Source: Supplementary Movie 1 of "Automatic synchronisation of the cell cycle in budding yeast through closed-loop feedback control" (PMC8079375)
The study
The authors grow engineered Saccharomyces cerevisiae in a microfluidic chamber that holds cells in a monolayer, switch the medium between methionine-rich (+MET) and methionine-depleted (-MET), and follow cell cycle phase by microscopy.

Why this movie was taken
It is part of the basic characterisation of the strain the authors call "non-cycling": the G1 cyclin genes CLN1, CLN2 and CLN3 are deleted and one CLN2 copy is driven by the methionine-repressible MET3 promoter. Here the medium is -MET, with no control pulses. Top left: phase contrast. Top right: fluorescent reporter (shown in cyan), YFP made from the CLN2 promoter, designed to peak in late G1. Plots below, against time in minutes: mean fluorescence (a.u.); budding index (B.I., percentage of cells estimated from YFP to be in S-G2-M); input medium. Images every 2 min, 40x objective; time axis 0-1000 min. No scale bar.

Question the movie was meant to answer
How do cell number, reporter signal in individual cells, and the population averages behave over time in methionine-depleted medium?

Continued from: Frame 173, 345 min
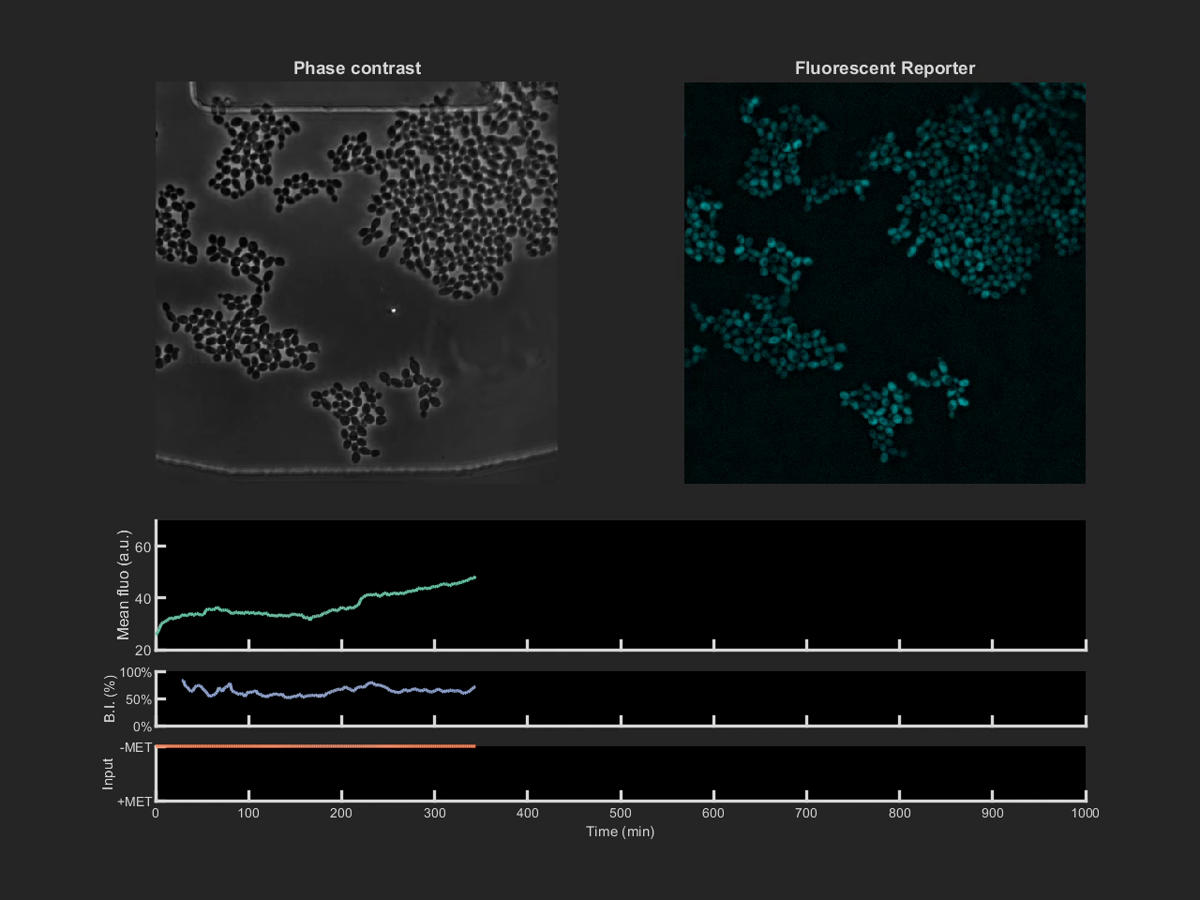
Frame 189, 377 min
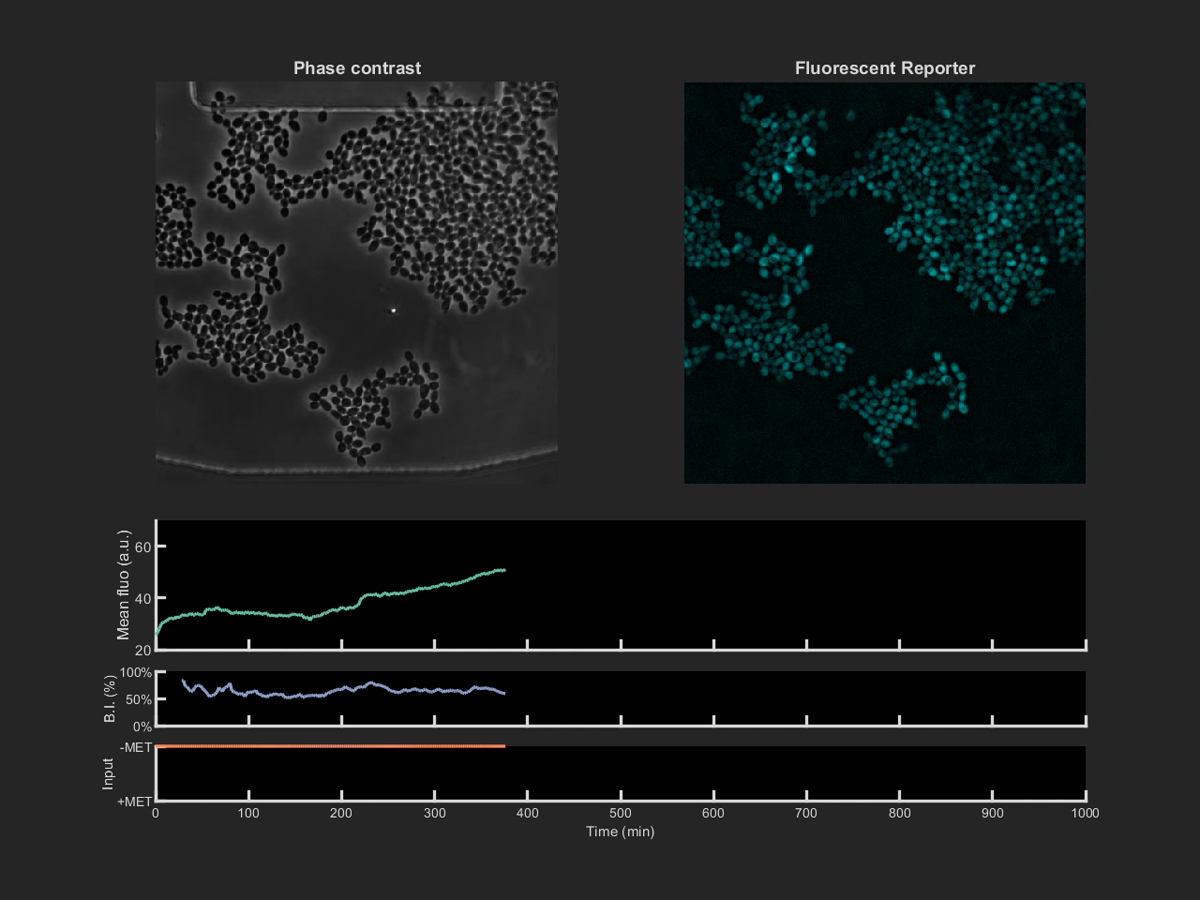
Growth on constant Cln2 continues, and the separate lineages are now becoming one sheet. The large colony absorbs both upper-middle groups, and by about 371 min the lower of these also reaches the upper-left cluster; the bottom cluster and the group above it have likewise joined. Because the chamber confines cells to a monolayer, new cells add area, and their growth probably pushes neighbours outward as well as filling the gaps.

CLN2 promoter activity remains patchy. A few cells on the inner side of the upper-left cluster become very bright from about 355 min, and others brighten inside the large colony by 367 min, while immediate neighbours stay dim. Even a crowded colony therefore shows no common phase.

Mean YFP rises from about 48 to 51 and flattens near the end, while budding index falls from about 72 to 60%. The earlier rise in budding index was thus transient: a small subset may have divided into G1, or the estimate may simply have fluctuated.

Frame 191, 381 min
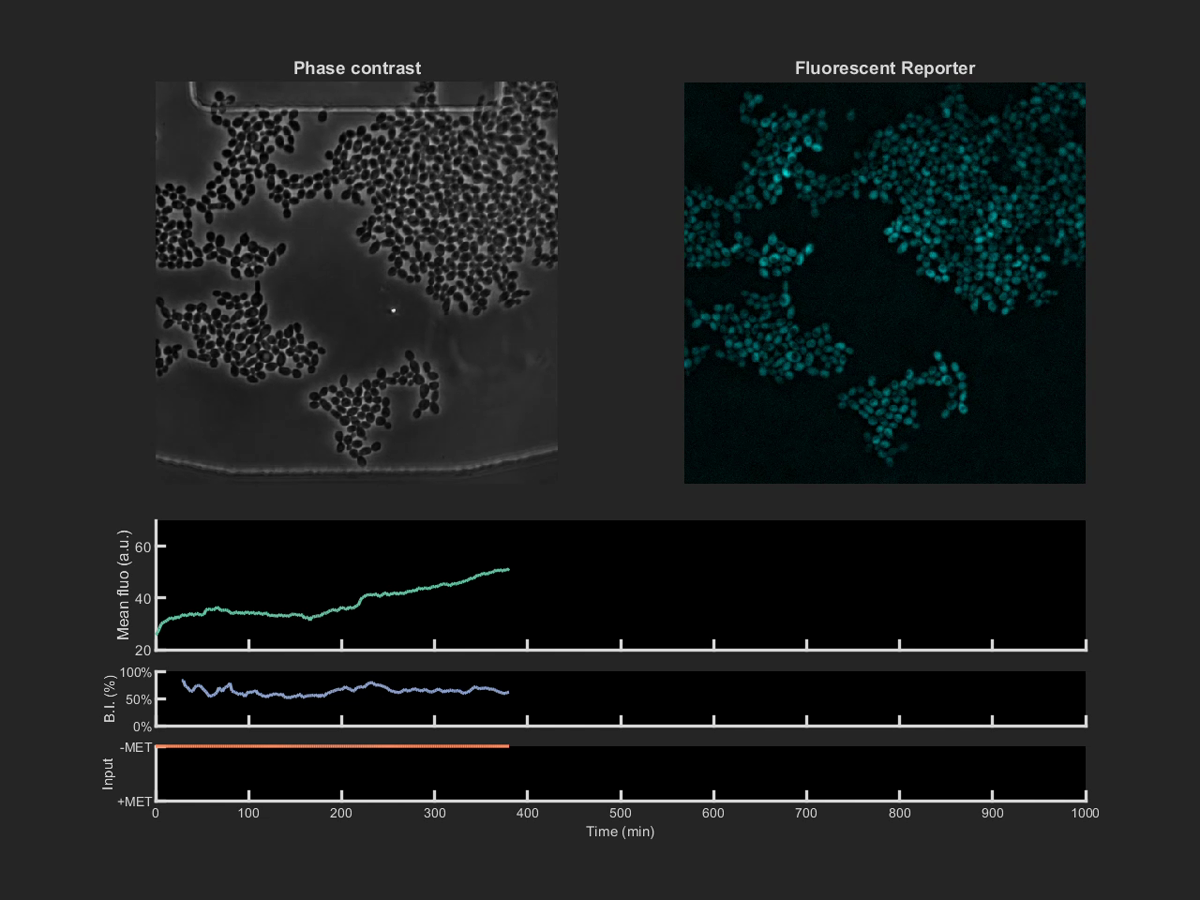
A short chain of cells breaks away and is redeposited here, far faster than growth can explain. At 379 min a long cell with about three round ones hangs below the small group just right of the left-edge group, linking it to the cluster beneath. By 381 min that chain is gone, leaving a long-budded cell projecting from the lower cluster's top. A chain of the same make-up and the same dim YFP now bridges the gap between the upper-left cluster and the left-edge group, several cell lengths away. The surrounding cells keep their places, so this was probably one loosely attached lineage carried across open medium by flow, with mother-daughter contacts holding it together. Growth pressure alone would have pushed neighbours as well.

CLN2 promoter activity shows no matching change: the very bright cells inside the upper-left cluster stay bright beside dim neighbours. Mean YFP holds near 51, and budding index barely recovers, to just above 60%, within its usual fluctuation.

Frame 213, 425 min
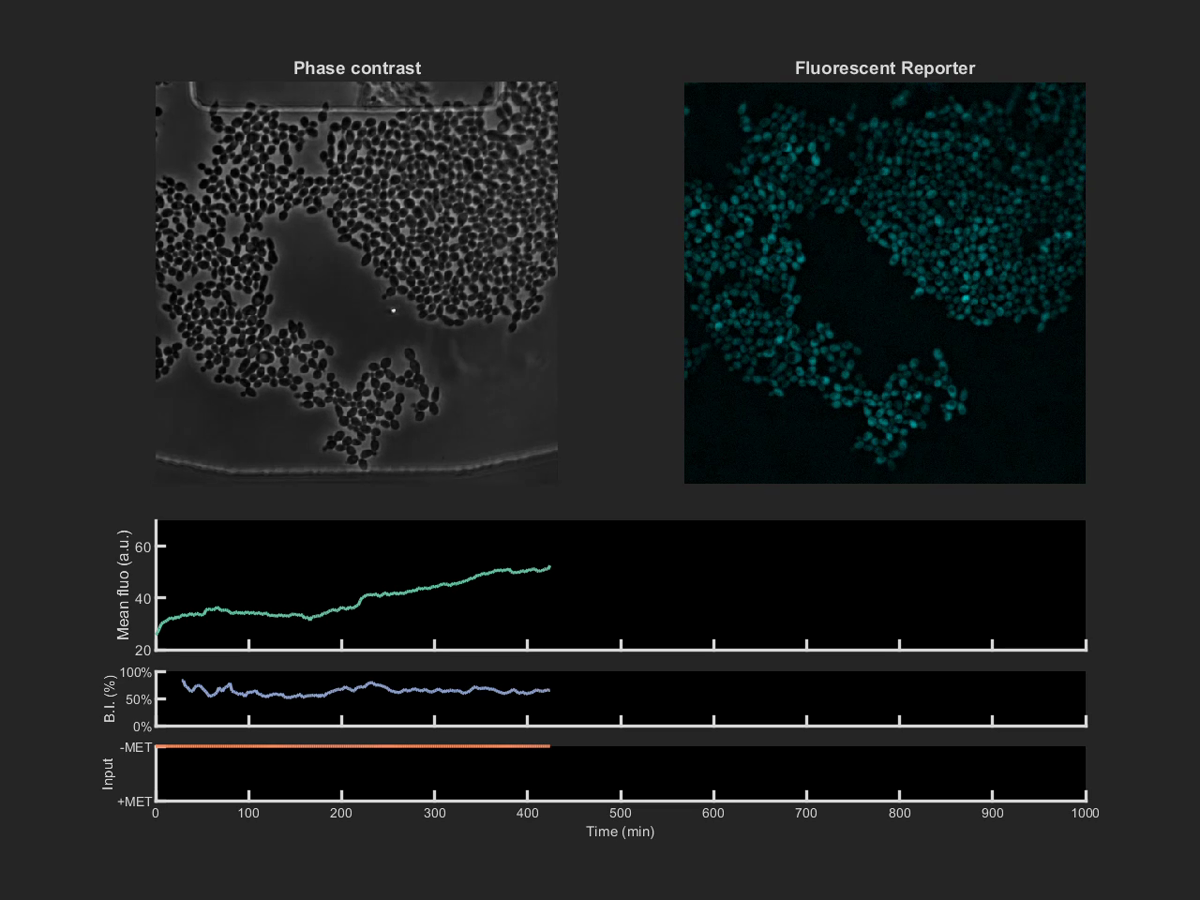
Constant Cln2 keeps the population growing, and the left-hand groups now close up into one continuous band. The small group beside the left-edge cells regains contact with the long-budded cell below by about 389-395 min. The gap there then fills, and the lower-left cluster reaches the bottom cluster by about 411 min. This gradual closure fits new cells and growing buds pushing the edges outward, unlike the sudden transfer at 381 min. The large colony's lower margin also advances.

CLN2 promoter activity moves on from cell to cell. The very bright cells inside the upper-left cluster fade by about 403 min, consistent with the end of late-G1 pulses, while a cell near the large colony's lower edge becomes prominent from about 417 min. On the colony's right flank, two adjacent round cells behave differently: they stay unbudded and YFP-dark, and one widens by about a quarter around a pale centre, probably an enlarging vacuole. It may be growing without passing Start.

Mean YFP pauses near 50-51 before edging to about 52, and budding index stays around 60-66%. With growth continuing, this is better explained by staggered individual pulses cancelling than by arrest; the earlier climb in mean YFP did not persist at the same rate.

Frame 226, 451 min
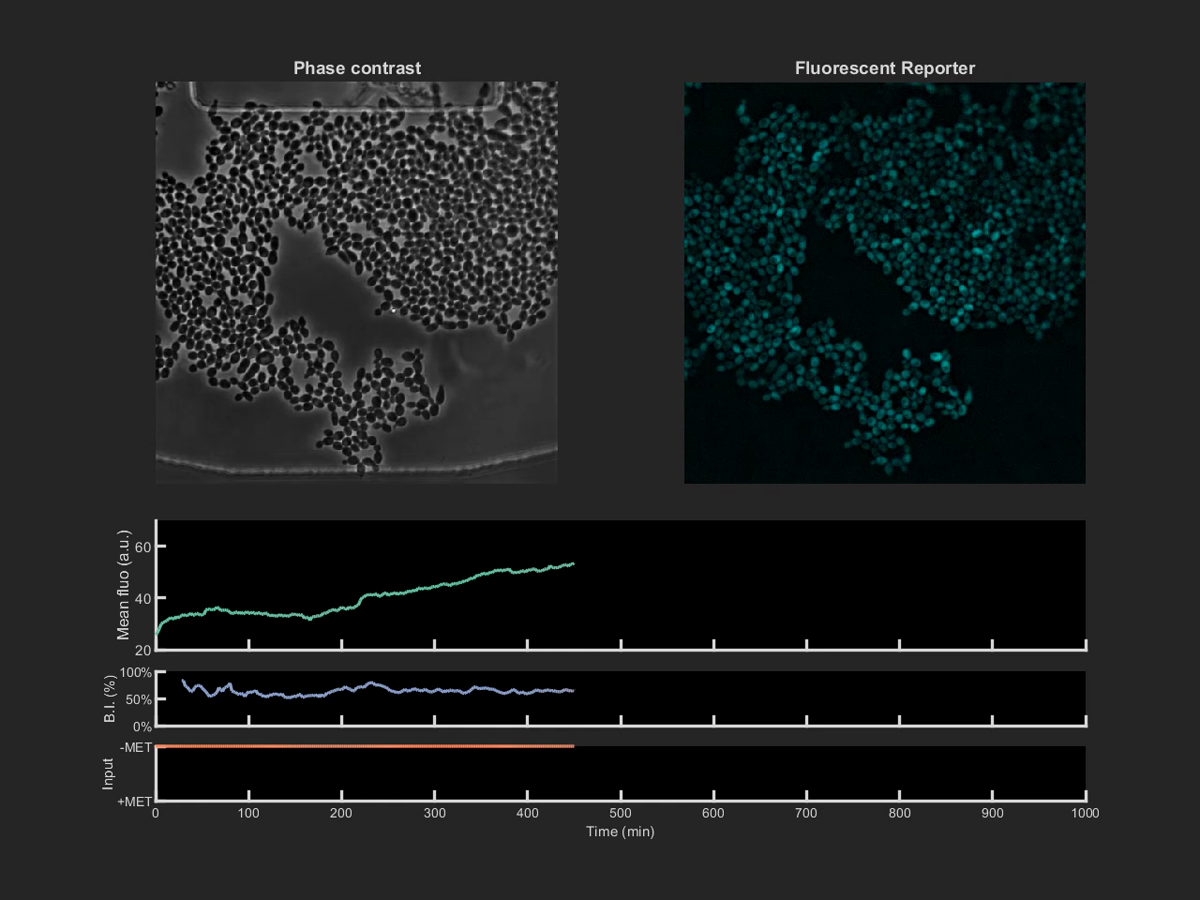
Growth on constant Cln2 now joins the upper-left cluster and the large colony across a broad front. The colony's upper-left flank spreads toward the cluster, largely closing the gap between them by about 433 min, and the junction then fills in, shrinking the open space below. Most of the closure takes under 10 minutes, so expansion of many cells behind the front, perhaps with some slippage, explains it better than divisions at the edge. The colony's lower margin advances only slightly. The bottom cluster also fills out and reaches the chamber boundary, so its growth is now likely to be directed sideways.

CLN2 promoter activity remains scattered: cells at the new junction, a few inside the large colony, and by 451 min one in the bottom cluster's branch are bright beside dim neighbours. Contact therefore does not visibly align phases. Mean YFP creeps from about 52 to 53, while budding index stays near 65%, as expected of steadily growing, unsynchronised cells.

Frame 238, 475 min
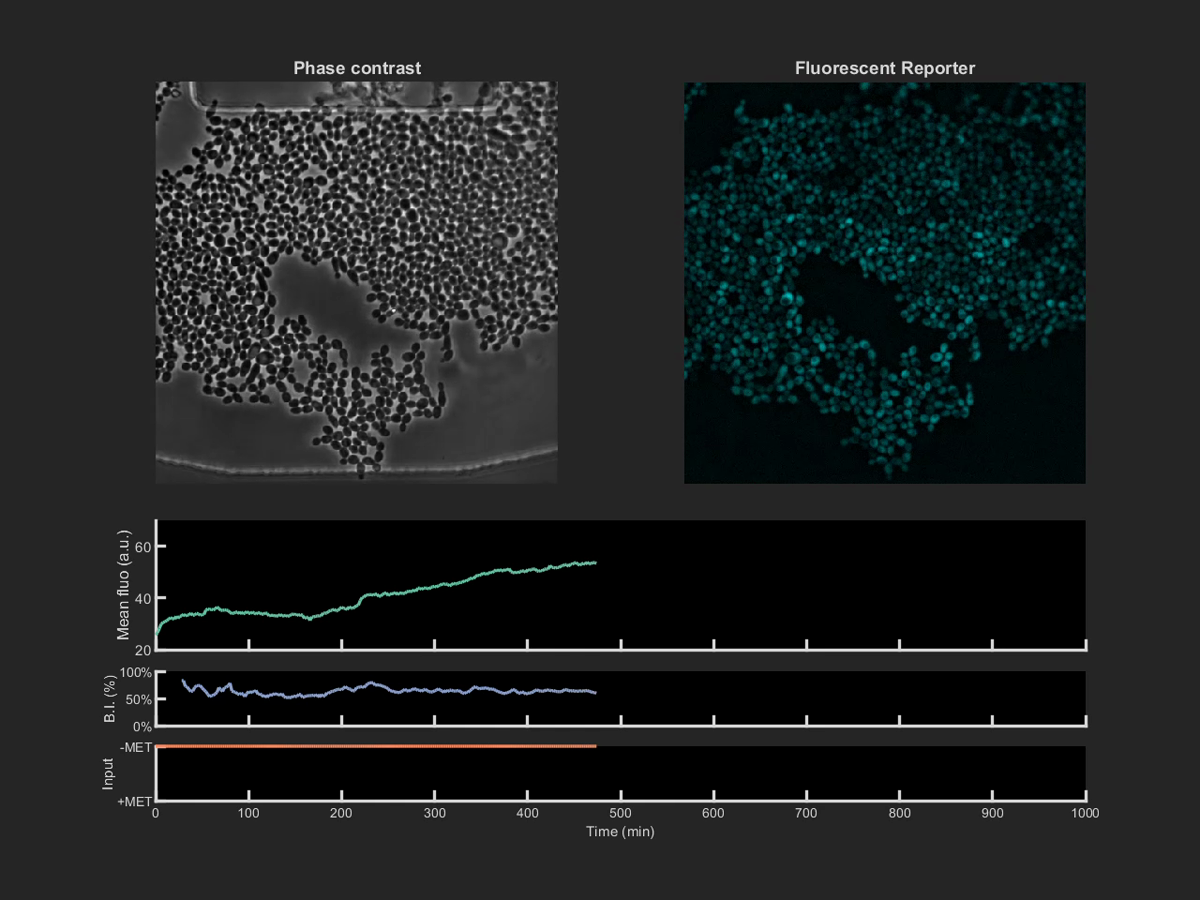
The sheet keeps growing on constant Cln2 and is now closing the open space at its centre. Cells along its upper margin push down into the space, while the small gap in the junction above packs shut by about 467 min. This progressive filling supports expansion from many cells behind the front. The large colony's lower edge changes differently: from about 459 min a short chain of cells peels away and swings down toward the bottom cluster's branch, nearly enclosing the space. That is probably pressure from behind rotating cells about loose mother-daughter contacts. Out-of-focus cells also accumulate beyond the upper chamber edge, probably pushed out or carried there by flow.

CLN2 promoter activity stays patchy, with a cell at the space's left margin becoming bright by 471-475 min. The two round, unbudded cells on the colony's right flank stay YFP-dark, and the pale-centred one is now about 45% wider than at 377 min, roughly three times the volume if spherical. A dead cell would not keep growing, so a block before Start is more likely. Mean YFP holds near 53 and budding index eases from about 65 to 61%, within its recent range, so no shared phase emerges.

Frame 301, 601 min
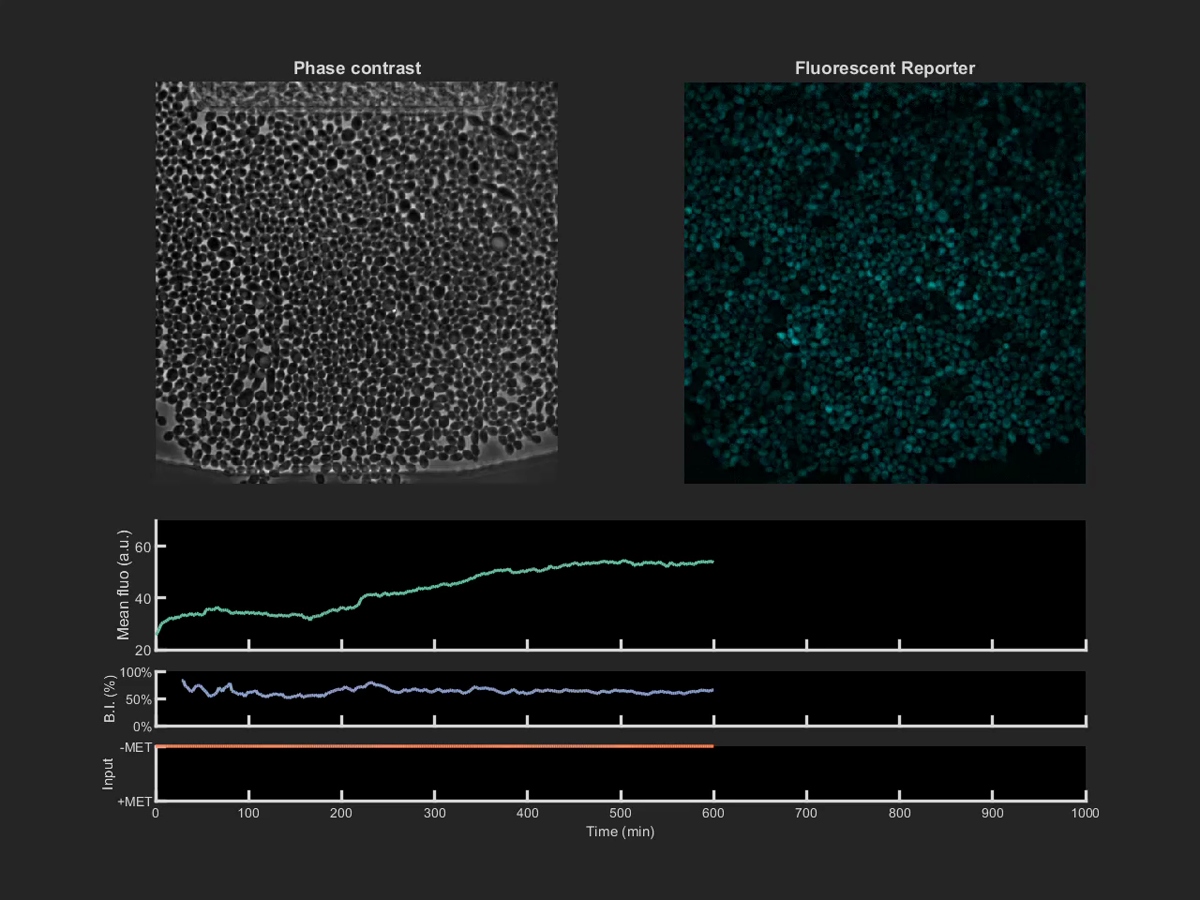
Constant Cln2 carries the population to near-complete filling of the chamber. The central space shrinks from both sides, is reduced to small gaps by 517 min and is gone by 537 min. The lower margin then advances and reaches the chamber boundary across most of its width by 581-601 min, leaving open bays only at the two lower corners. Out-of-focus cells now pack the strip above the upper edge, and some lie beyond the lower boundary. Growth pressure is therefore probably pushing cells out, so the visible cell number will soon understate proliferation.

CLN2 promoter activity remains a patchwork of bright and dim neighbours. Mean YFP levels off near 53-54 with only a slight dip, and budding index stays around 60-66% through more than one estimated cycle, as expected of an unsynchronised population near steady state.

A few large round cells lie in YFP-dark spots. The pale-centred one on the right keeps widening, by almost a fifth since 475 min, which argues against death. It is probably held before Start while growth continues: in other work, yeast arrested in G1 enlarge for hours without dying, partly by vacuole expansion (PMC6386581).

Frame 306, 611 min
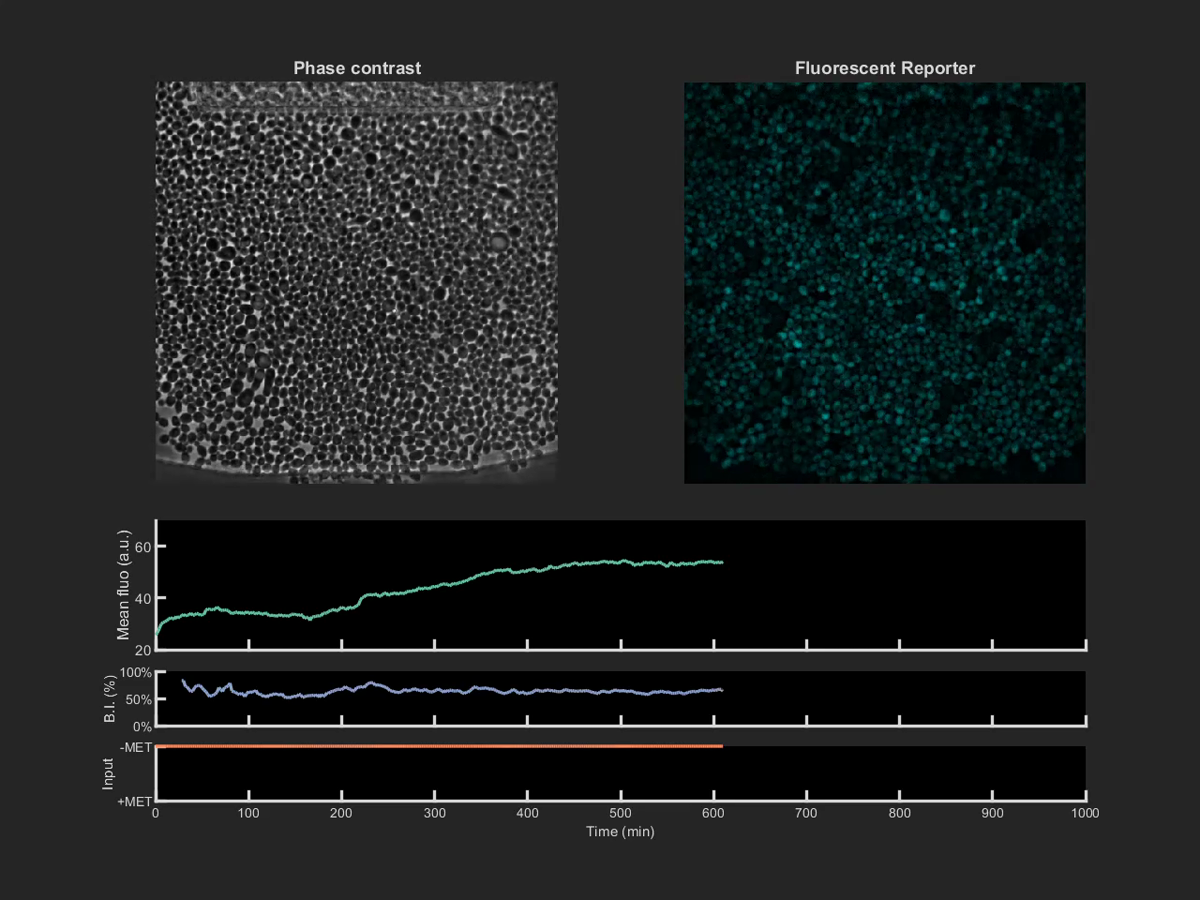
Constant Cln2 keeps the packed population growing, and cells now push into the last open ground at the two lower corners. Both bays shrink over these 10 minutes. Ten minutes is only about a ninth of the estimated cycle, so the combined enlargement of many cells behind the margin, easing existing cells forward, probably explains this better than local divisions.

CLN2 promoter activity remains a mosaic, although the brightest cluster left of centre fades slightly. The near-total loss of YFP at 609 min and its return at 611 min is again display scaling to a bright speck, because mean YFP continues smoothly near 54. Budding index stays near 65%, so there is no sign of synchronisation or crowding-induced G1 arrest. The pale-centred cell on the right stays unbudded in its YFP-dark spot; 10 minutes is too short to show further growth in it.

